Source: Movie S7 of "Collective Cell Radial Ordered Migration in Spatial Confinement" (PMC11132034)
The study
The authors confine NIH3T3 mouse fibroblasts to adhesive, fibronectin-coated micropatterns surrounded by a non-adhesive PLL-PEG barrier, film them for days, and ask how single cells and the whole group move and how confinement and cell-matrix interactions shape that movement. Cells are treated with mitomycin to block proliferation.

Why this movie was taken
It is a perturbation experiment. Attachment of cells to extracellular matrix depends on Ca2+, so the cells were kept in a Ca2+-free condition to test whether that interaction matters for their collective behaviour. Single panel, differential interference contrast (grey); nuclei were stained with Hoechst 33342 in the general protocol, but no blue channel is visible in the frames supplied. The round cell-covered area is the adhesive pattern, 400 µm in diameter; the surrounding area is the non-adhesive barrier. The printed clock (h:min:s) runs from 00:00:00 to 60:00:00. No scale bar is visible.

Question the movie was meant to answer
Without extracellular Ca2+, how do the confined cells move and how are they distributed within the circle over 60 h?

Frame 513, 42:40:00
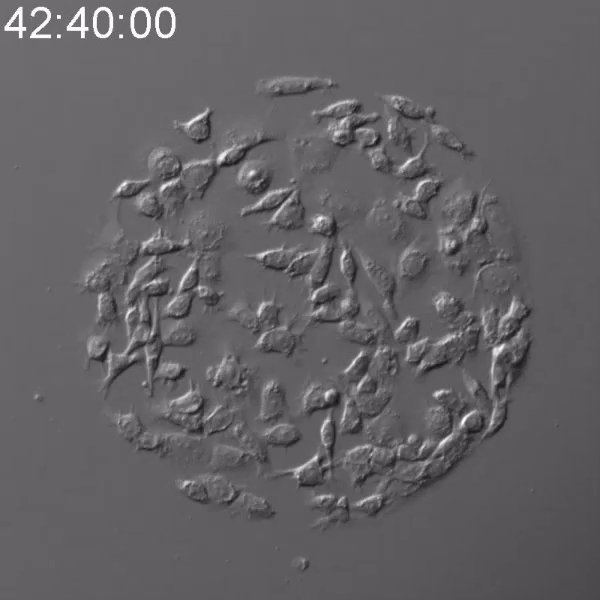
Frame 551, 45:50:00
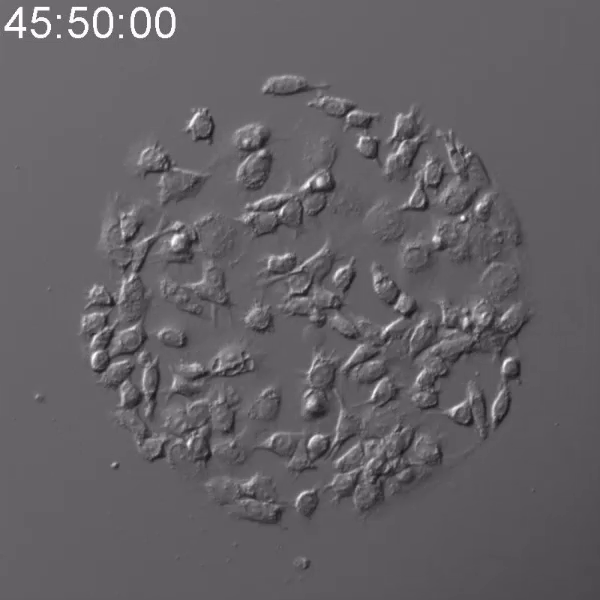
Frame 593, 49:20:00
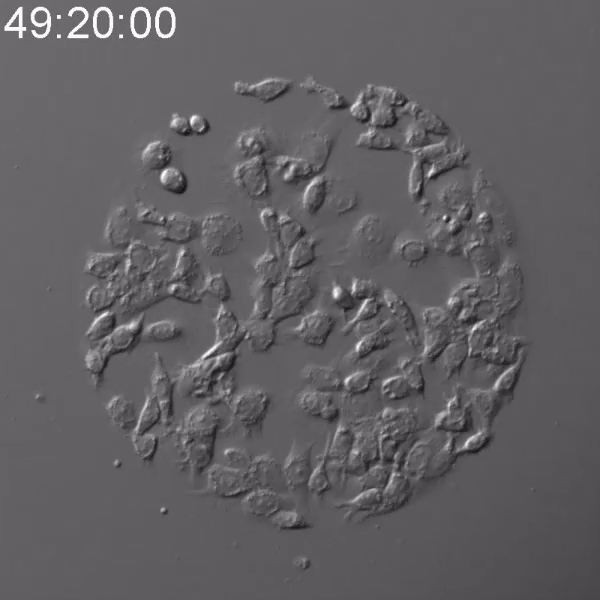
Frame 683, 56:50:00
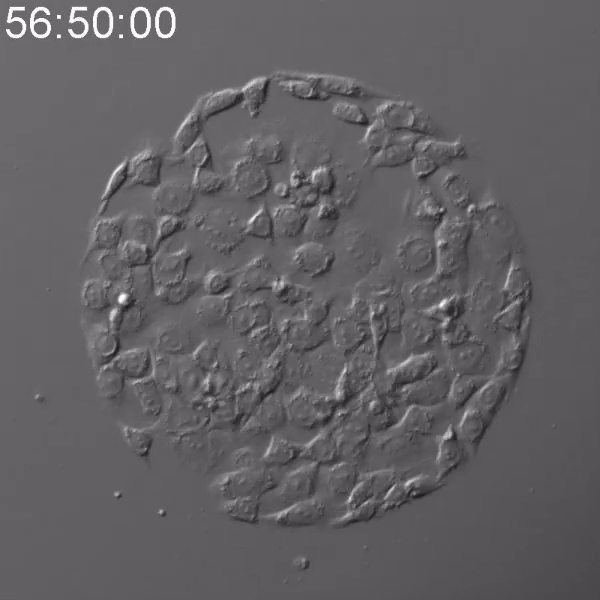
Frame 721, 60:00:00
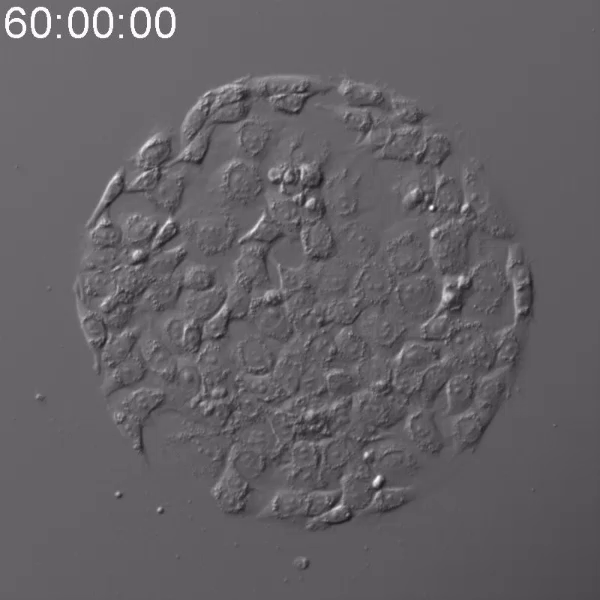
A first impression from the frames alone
Contracted fibroblasts respread after some 40 h although external Ca2+ was removed. Frames: bare fibronectin separates thick, narrow cells from about 7 h. It is still widespread at 49:40, but by 56:50-60:00 flat nucleated cells cover most of the island. Knowledge: Mg2+ can support integrin adhesion to fibronectin, so spreading without Ca2+ is possible, but that does not explain why it comes so late. Inference: cells may deposit matrix, remodel integrins, enlarge after division block, or regain Ca2+ from serum or dying cells. The late recovery suggests that the perturbation is not one steady state.

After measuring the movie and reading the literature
Calcium-starved fibroblasts flatten again after two days
In the one calcium-free island filmed, thick, separated mouse fibroblasts flatten again after about 42-48 hours and refill most of their island without an increase in cell number; a brief inward pulse near 55-57 hours does not last to the end.

Replicate islands, free calcium and adhesion markers could not be tested, so this is one event in one of one calcium-free island and its cause is open.

The reader's observation holds. Flat cells thicken over the first 10 h, leaving visible bare substrate between them. Strong relief covers about 0.20 of the island from 20 to 44 h, then falls to 0.11. The smooth, apparently bare fraction falls from 0.235 at 48-50 h to 0.134 at 58-60 h, in the same direction at all three thresholds. Fits place the turns near 42 and 48 h, but there is no common start: lower right fills from about 23-40 h, partly perhaps by cells moving there; left and centre follow; upper right stays open longest. Hand counts from Fig S11 give about 124 nuclei at 0 h and 116 at 60 h, so division did not fill the gaps. Nuclei are sharp at 60 h. The mask misses thin lamellae: it does not show the early contraction and cannot give absolute coverage. Cell area was not measured singly.

None of four calcium-containing movies shows this late refilling. In Movie 1 compact cells flatten by about 20 h and strong inward order follows. The final calcium-free cells look like that stage, which suggests delay, though the two movies start from different shapes.

I tested whether inward order returns with spreading. Overlapping windows suggested so, but non-overlapping ones do not: one of 20 three-hour windows stands out (54-57 h, Q 0.31), and the last is back at 0.06. The pulse is real in the pixels (17 of 18 steps, all quadrants), but it is brief, and rim cells also moved inward at 12-18 h. Sustained recovery of collective order is not supported.

The paper reports inhibited centripetal movement. Fig S11 shows only the first and last images, averages velocity over 10-50 h, and carries late inward rows in its kymograph without comment. Respreading is not described, and the Experimental Section gives no calcium-free recipe or chelator.

The best account is partial recovery of spreading under nominal calcium removal (about 60%, inferred). Returning calcium, magnesium-supported adhesion (PMC4094514), new matrix and mitomycin enlargement (PMC4370869) all remain possible. Ionic control of spreading is known; what is left as new is the two-day time course. Replicates, measured calcium and exchange into fresh calcium-free medium with and without chelator at 45 h would decide.

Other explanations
1) Ca2+ returns to the medium from serum or dying cells. For: no chelator described; debris appears on the barrier. Against: quadrants recover at different times, unlike a well-mixed medium (weak). About 30%, untested. 2) Mg2+-dependent adhesion remodelling or new matrix. For: slow course. Against: nothing measured. About 30%, untested. 3) Mitomycin enlargement. For: nuclei not increased; enlarged mitomycin-treated Swiss 3T3 are reported at 2 weeks (PMC4370869). Against: same-drug controls flatten by about 20 h. About 25% as contributor. 4) Migration redistributing cells: contributes in LR and to the lower-left density at 60 h; alone it does not explain loss of relief and refilling at constant number. 5) Proliferation <5% (about 124 vs 116 nuclei; 50 h not countable). 6) Focus or compression artefact <5%. 7) Toxicity: bright rounded clumps at 56-60 h and falling speed (18 to 8.5 µm/h) are compatible, but most cells keep visible nuclei; <10%. For the inward pulse: chance or a short retraction event. Static debris shifts by at most about 2 px over 53-60 h, and uniform drift was removed, so stage drift is unlikely; a single pulse in 60 h carries little weight.

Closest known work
Nearest opened: PMC4094514 - NIH3T3 on fibronectin; removing both Ca2+ and Mg2+ reduces cell and focal-adhesion size, Mg2+ alone supports adhesion, and aligned cells respread within 1 h after shear. Same cells and ligand; differs in minutes-to-hours timing, applied shear, no two-day spontaneous recovery. Source PMC11132034 (opened): same island, inhibition reported, respreading not described. PMC4370869 (opened): enlarged mitomycin-treated Swiss 3T3 at 2 weeks, no Ca manipulation. PMC10198726 and PMC11285874: abstracts only, no Ca manipulation. Nine searches found no report of spontaneous late respreading in Ca-free medium; older low-calcium 3T3 literature is poorly covered. Left as new: the slow time course (contraction, about 30 h separated, then refilling) in one island.

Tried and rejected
My earlier claim that inward order returns with respreading, at about five null SDs: rejected as a lasting change after splitting the overlapping windows. Un-normalised inward velocity at 54-60 h is 0.80 µm/h (z 4.5), but other six-hour windows are 0.00-0.38 (z up to 1.5), and before drift removal the outer zone at 12-18 h was 0.70 against 0.77 at 54-60 h, so even the rim signal is not unique to the late phase. Early overlapping windows also reached p 0.004 (12-18 h, Q 0.11), p 0.02-0.04 (9, 15, 27 h). Whole-island contrast and coarse texture masks were too weak. Uniform onset rejected by quadrants; division rejected by counts. First null script crashed. Movies 3 and 4 not opened (microglia, simulation).

